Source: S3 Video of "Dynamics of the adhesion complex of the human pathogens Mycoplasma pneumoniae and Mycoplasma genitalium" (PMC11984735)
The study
Mycoplasma pneumoniae is a wall-less bacterium that can attach to surfaces and glide, using a surface adhesion complex made of the proteins P1 and P40/P90. The authors study the structure of this complex and test what antibodies against its different parts do to living cells.

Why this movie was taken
It is one of a set in which different antibodies are added to cells growing in chamber slides. Here the addition is a mouse polyclonal antiserum raised against the large N-terminal domain of P1 (residues 29-1375). Strain M129 cells are in SP4 medium with 3% gelatin at 37 °C, imaged on an inverted microscope as a single greyscale panel with no fluorescent marker. Images were taken every 0.5 s and are played at 20 frames per second; the total real time of this file is not certain. Blank frame(s) early in the movie mark the moment the antiserum was added. No scale or clock is given.

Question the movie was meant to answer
Does this antiserum change the movement or surface attachment of the cells, and if so, how and when?

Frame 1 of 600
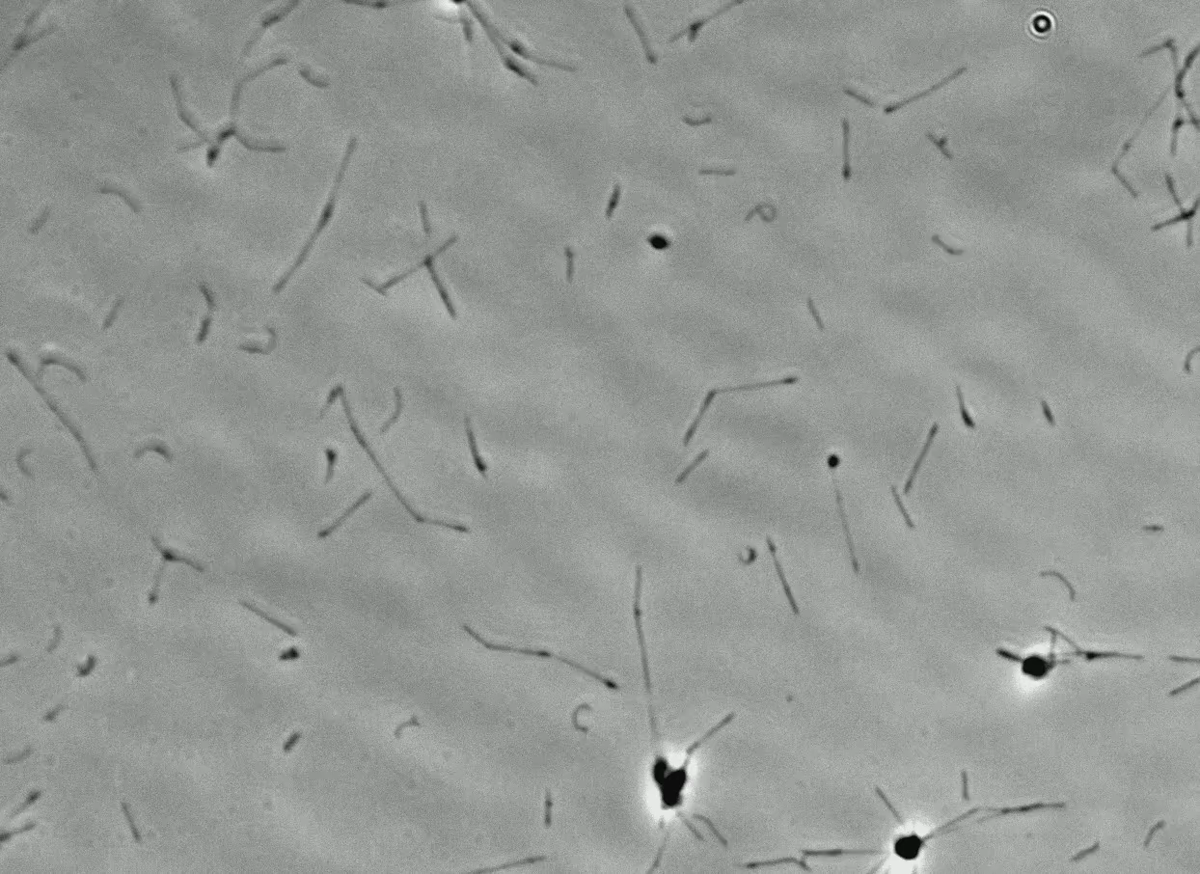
These are *Mycoplasma pneumoniae* cells, bacteria with no wall, whose shape depends on an internal cytoskeleton beneath a single membrane. One pole normally forms a tapered attachment organelle, with P1 and P40/P90 clustered on its surface. From other work, this complex binds sialylated glycans, here probably on serum glycoproteins coating the chamber floor. Cells glide organelle-first, and the favoured model is that an internal motor drives adhesins through repeated cycles of binding, pulling and release. Adhesion and movement therefore share the same molecules: an antibody could block new binding and detach cells, or lock the complex and stall them in place. The antiserum against P1's large N-terminal domain will test this, although a polyclonal, bivalent mixture could also crosslink adhesins or cells.

Before the addition, the population is well spread over the surface. Many slender cells lie flat and in focus, as expected for attached cells, some straight and some bent into arcs or hooks. Longer filaments with swellings along them are probably cells joined end to end or not yet separated after division. A few dense, phase-dark clumps with cells radiating from them look like aggregates or small microcolonies. One still frame cannot show who is gliding, so the next frames must establish the baseline.

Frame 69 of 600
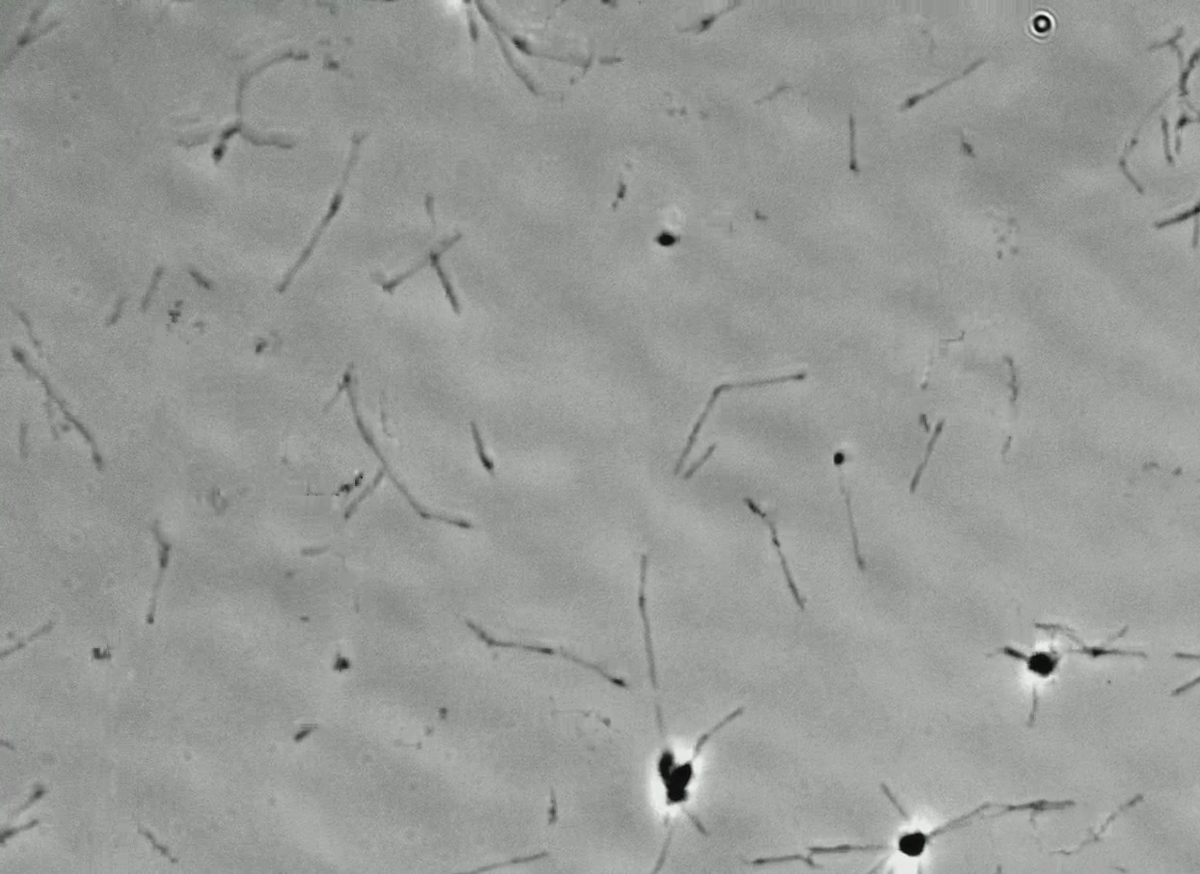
The population shows a vigorous baseline: many free cells glide while chains and aggregates mostly stay put. In the opening ten seconds, if frames are 0.5 s apart, about 38% of the short cells and fragments leave their place within ten frames. Moving cells typically advance about one cell length in ten frames. That is a few tenths of a micrometre per second for a cell near 2 µm long, within the range known from other work (up to 1 µm per second, PMC4923136). Later, one short cell advances beside a straight filament at a similar rate. A curled cell travels to the end of a neighbouring straight filament and stays in contact with it. Travel in many directions, while neighbours hold still, fits active gliding and not flow or drift.

Some short cells and most branched chains and dense clumps barely shift, perhaps because many attachment organelles pull in opposing directions. Their immobility therefore cannot be credited to antibody.

No blank frame has appeared, so this is still before the antiserum. From about frame 40 video compression leaves moving cells broken and speckled, so the clearest baseline is the first twenty frames; I would not read the speckling as lysis or detachment.

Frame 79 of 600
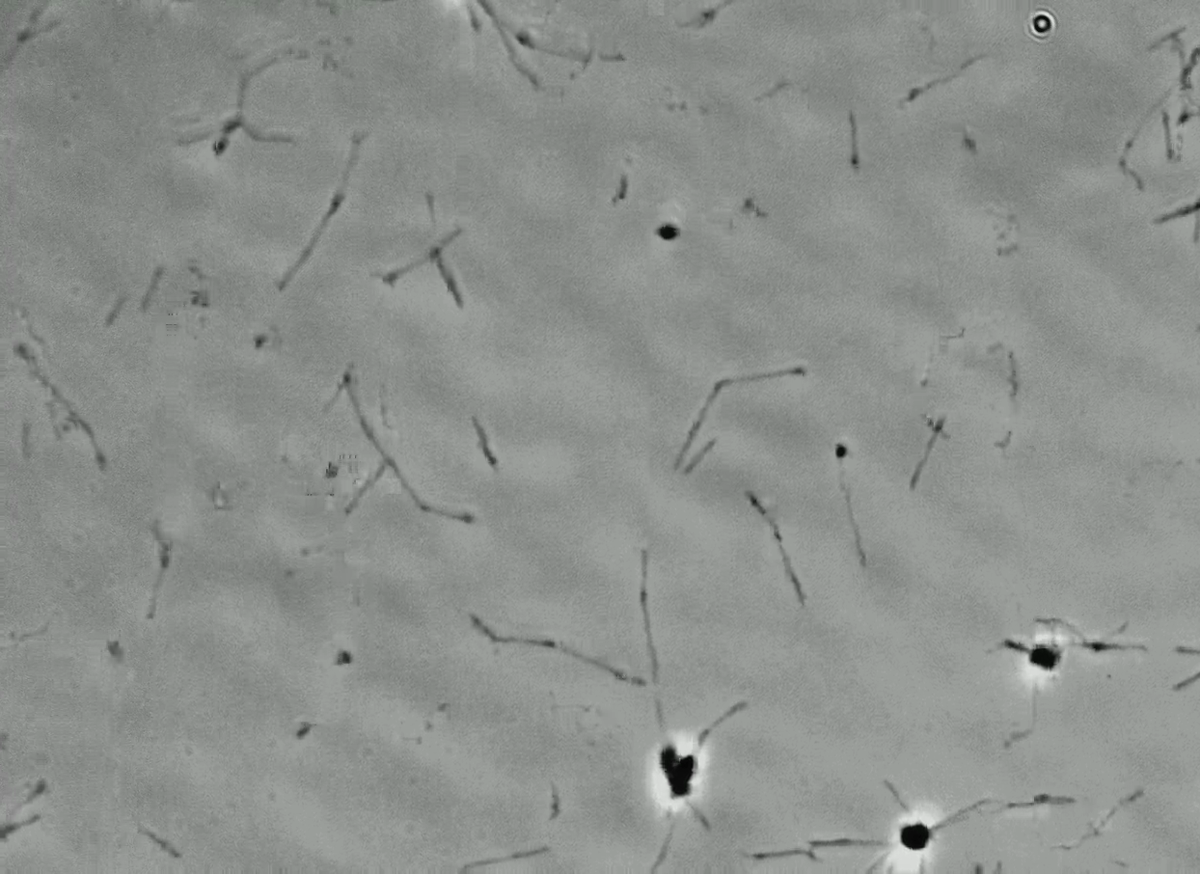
The population is still gliding as it was before, and cells touching chains or clumps now prove motile too, so these groups are not simply anchored. At one clump, a thin strand lengthens and bends sideways within the first few frames, with a small dense end leading. A free slender cell had glided up to this clump from the other side earlier, so the strand may be that cell passing along the clump and out again. Its tip then stays in place for the last few frames, which is too short, in a view that compression barely refreshes here, to call a stall.

A long chain advances one end onto the neighbouring straight filament while its other end barely moves, so the chain is being extended or straightened, not carried along. That is what a gliding front cell pulling on still partners would do. The small shift shared by the larger structures is probably stage drift.

I see no blank frame, so all of this is baseline behaviour and not an antibody effect.

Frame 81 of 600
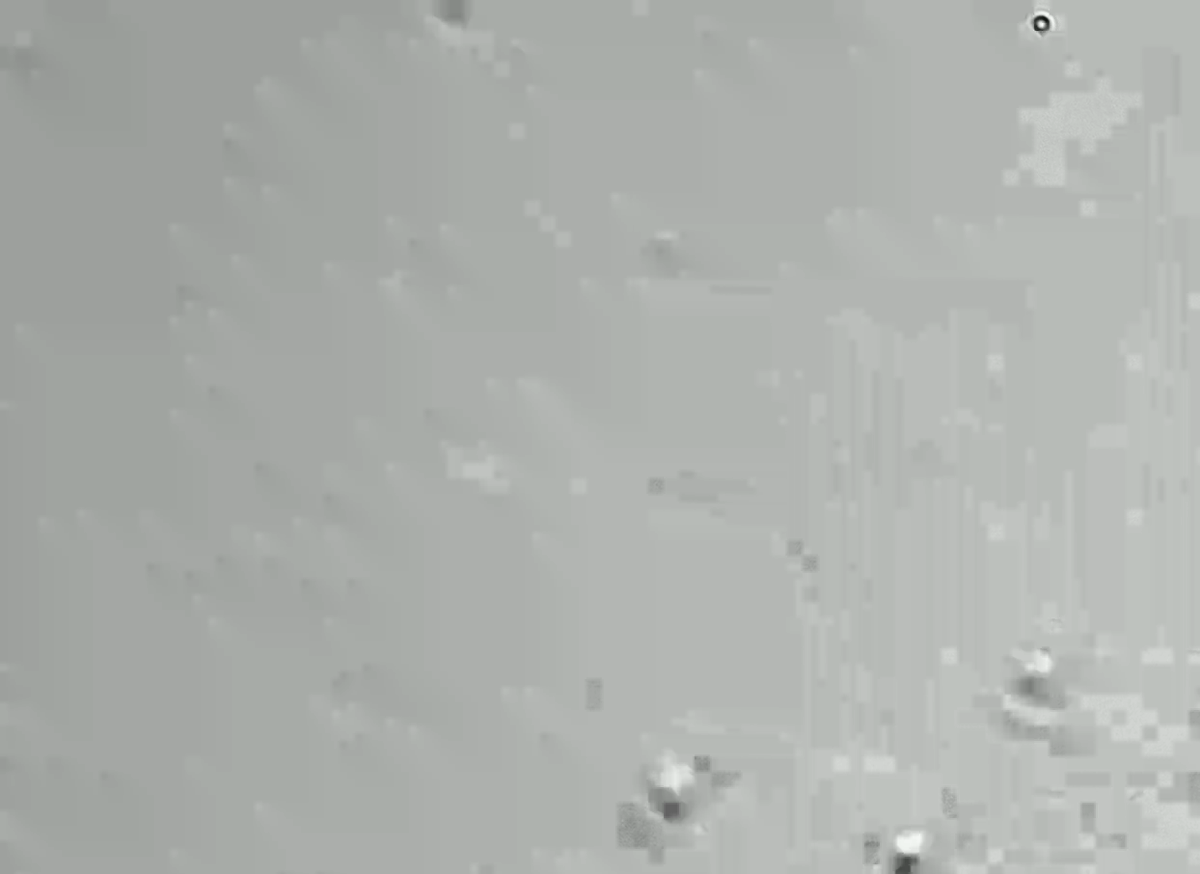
The antiserum is probably being added now, so frame 79 is the last clear view of untreated cells, still attached and gliding. The field darkens abruptly and then brightens again within two frames, and the slender cells become unreadable everywhere at once, with only blurred traces of the dense clumps left. Antibody binding would not erase a whole population in one frame interval, so I read this as disturbed illumination or focus plus video compression, not as mass detachment or lysis.

Antibody cannot be assumed to have reached P1 yet. IgG must mix and diffuse through viscous gelatin medium to the chamber floor, so any delay before an effect will include delivery time as well as binding. Pipetting may also push cells about by flow. When cells are visible again, the useful tests are whether the same chains remain attached and whether single cells still glide independently.

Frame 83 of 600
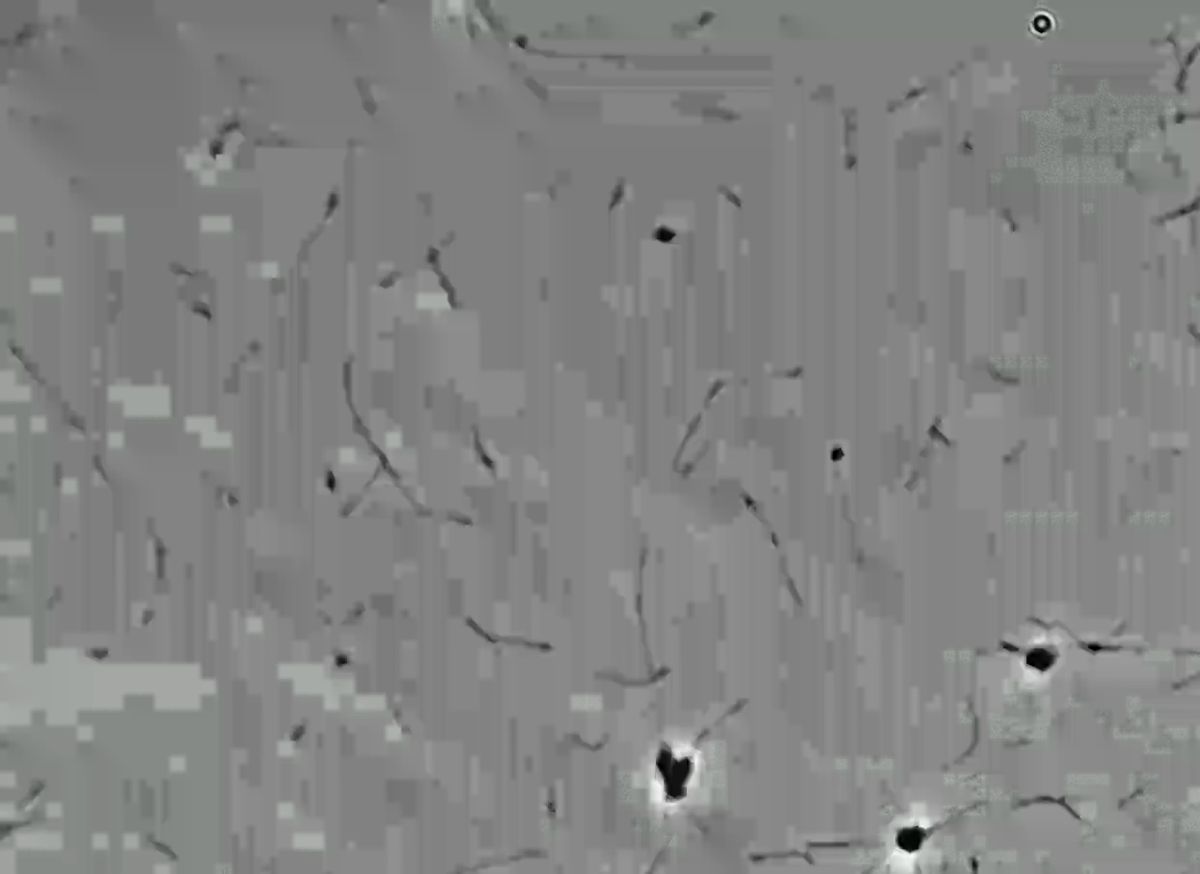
The cells have stayed on the surface through the addition: slender single cells, bent chains and a forked chain lie in focus across the field, and the dense clumps keep their places. The previous blackout was therefore a disturbance of light or focus, not mass detachment or lysis.

Some cells have moved on meanwhile. The chain that had just reached the straight filament has lost its front cell, which now lies across that filament's base. The strand at the other clump has swung well away from where it was. That is further than baseline gliding would carry it in four frame intervals, so the recording was probably paused during the addition, or compression had been holding old positions. The real time since the antiserum is therefore unknown.

At least for many cells, P1-P40/P90 binding withstood the disturbance, and any antibody that has already arrived has not released the population at once. Because binding is spread over many adhesins per organelle, a cell could probably lose some contacts and still hold. Patchy image recovery makes apparent losses of single cells unreliable.

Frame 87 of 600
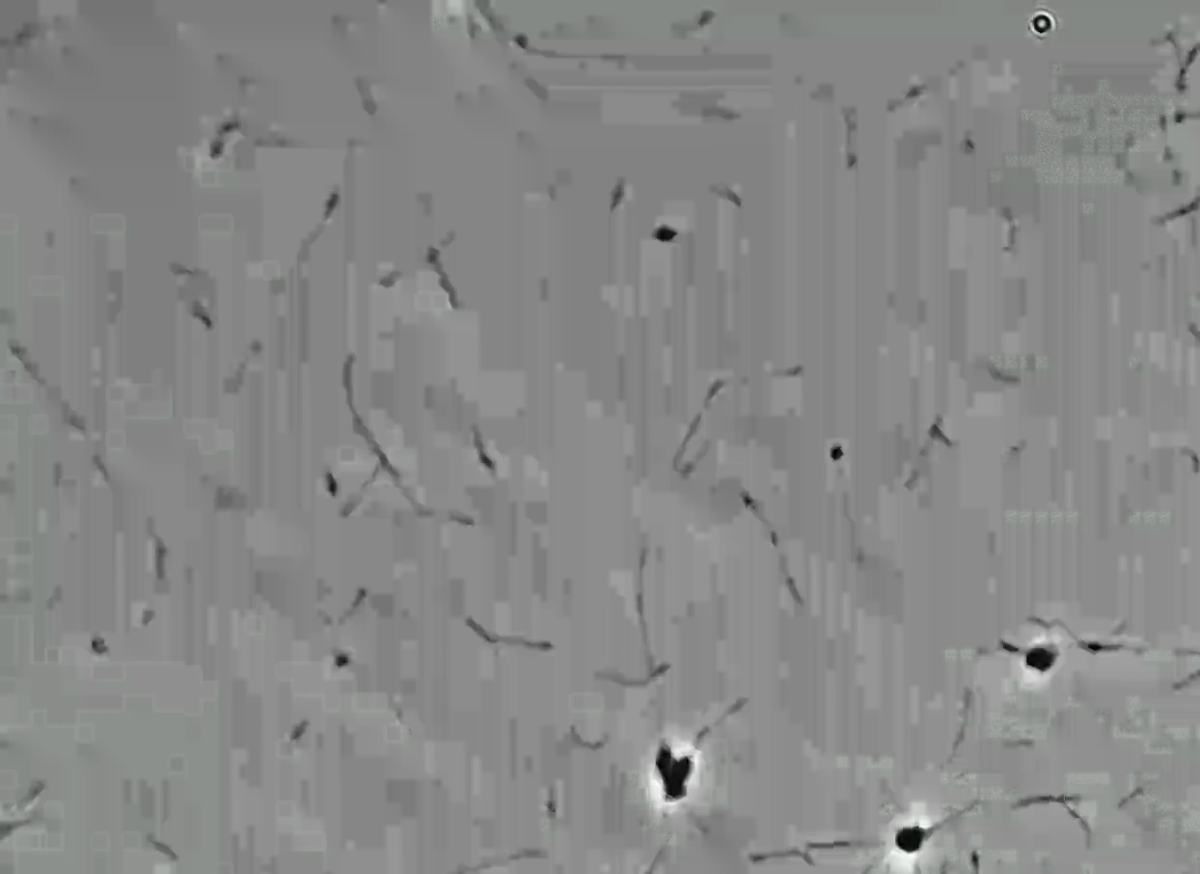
Some cells are still moving within about two seconds of becoming visible again, if frames are 0.5 s apart, so the addition has not stopped the whole population at once. Near a small dense clump, a short slender cell extends away from it with its dense end leading, which probably marks the attachment organelle. Close by, a compact cell turns from a flat bar into a tight curl, and a short cell high in the field bends into an arc. The forked chain, long filaments and large clumps hold still meanwhile, so flow or stage drift cannot explain these changes.

Motor-driven adhesin cycling probably continues in these cells, perhaps because little antibody has reached the floor or too few P1 molecules are bound. Curling could also come from a front pulling while the rear stays stuck, which the baseline cells showed too. Image recovery exaggerates some shape changes, and most cells barely move over so short a time, so slowing cannot yet be judged. I see no clear detachment.

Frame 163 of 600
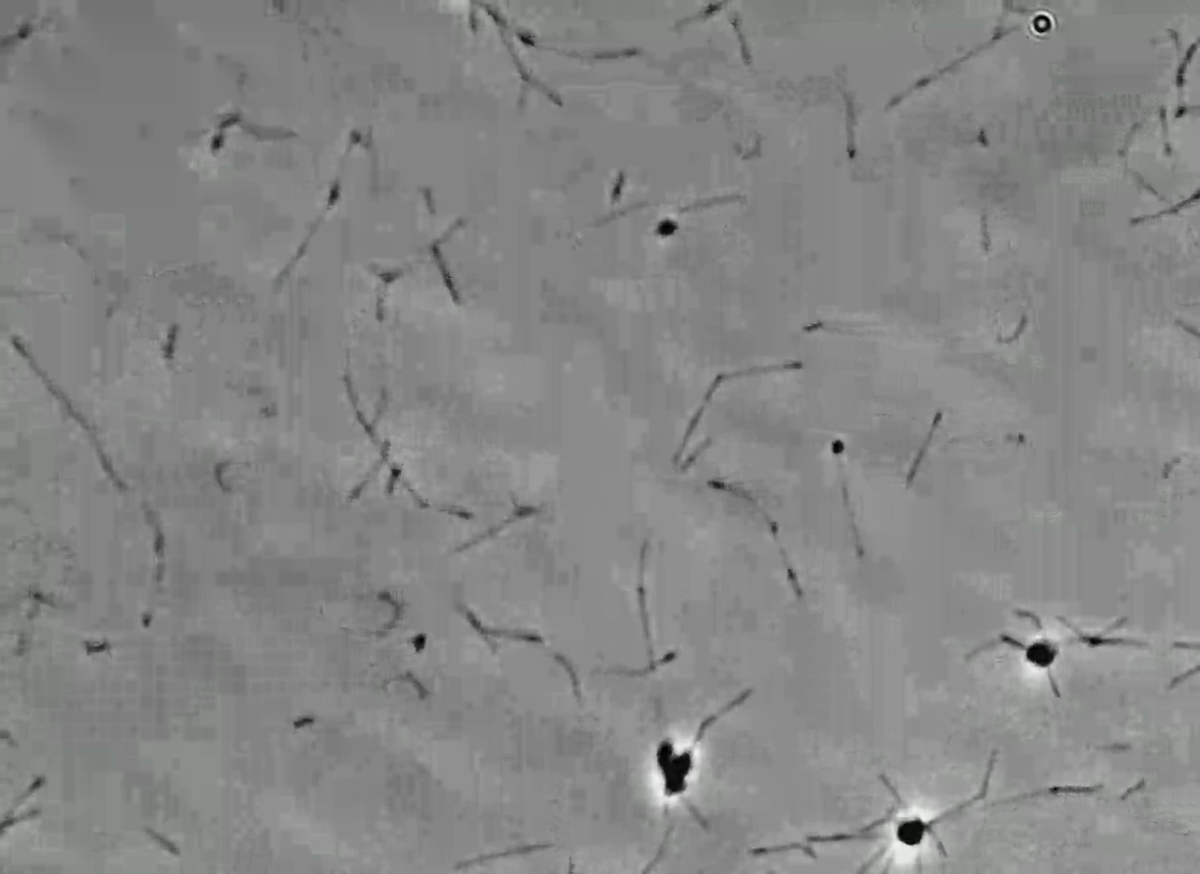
Gliding persists well after the addition, for roughly 38 seconds of imaging if frames are 0.5 s apart, so any antibody already bound has not locked or emptied the adhesion complex across the population. The clearest case is a curved cell near the forked chain that travels around a tight loop, completing most of a circle while staying on the surface. To hold such a path, its adhesins must still be binding and releasing in turn; its bent body or an off-axis organelle probably steers the pull to one side.

A short, dense cell also works its way along the forked chain. Another slender cell reaches the chain's far end and stays in contact, while the chain itself holds its place. These contacts could hint at crosslinking, but untreated cells made them too.

Some short cells pivot with little net travel, probably held at one end. I see no wave of detachment. Either too little antibody has reached P1, or early binding leaves enough working adhesins; modest slowing cannot be excluded.

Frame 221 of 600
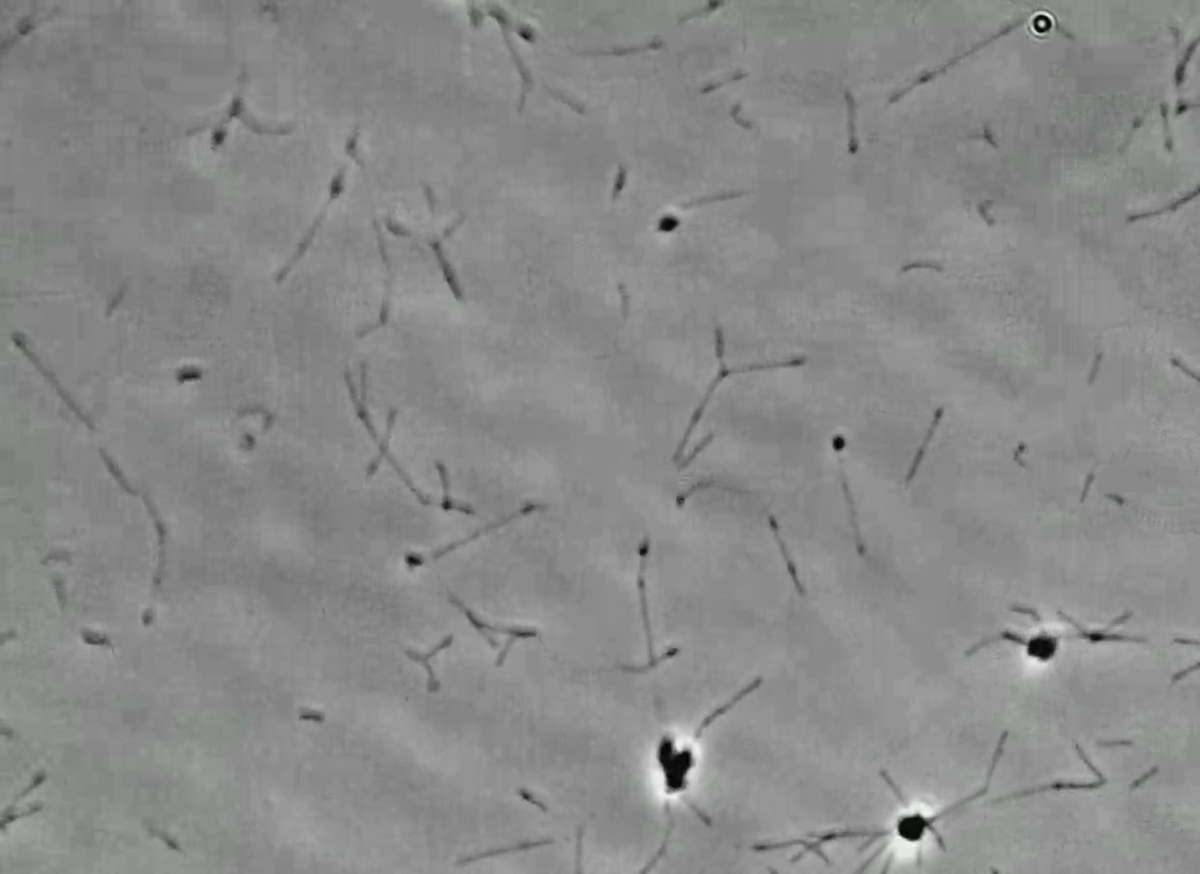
The adhesion complex still supports gliding about 70 seconds of imaging after the addition, if frames are 0.5 s apart, and cells both leave and join neighbours. At the V-shaped pair, one slender cell extends steadily away from the apex, separates, and ends touching a small forked group below. In the centre, the upper member of a curved chain pulls away from its partner, while a free cell probably glides into the bend of the angled chain and becomes its third arm.

Such separations argue against widespread, irreversible antibody crosslinking, though weaker bridging remains possible. They could be normal parting of touching or freshly divided cells by motor pull.

One dense cell creeps steadily to the end of a slender neighbour, and curled cells keep turning. The dense cell on the forked chain stops near its far end, but one stall amid moving neighbours is weak evidence of inhibition. There is still no wave of detachment, so enough P1 probably remains functional.

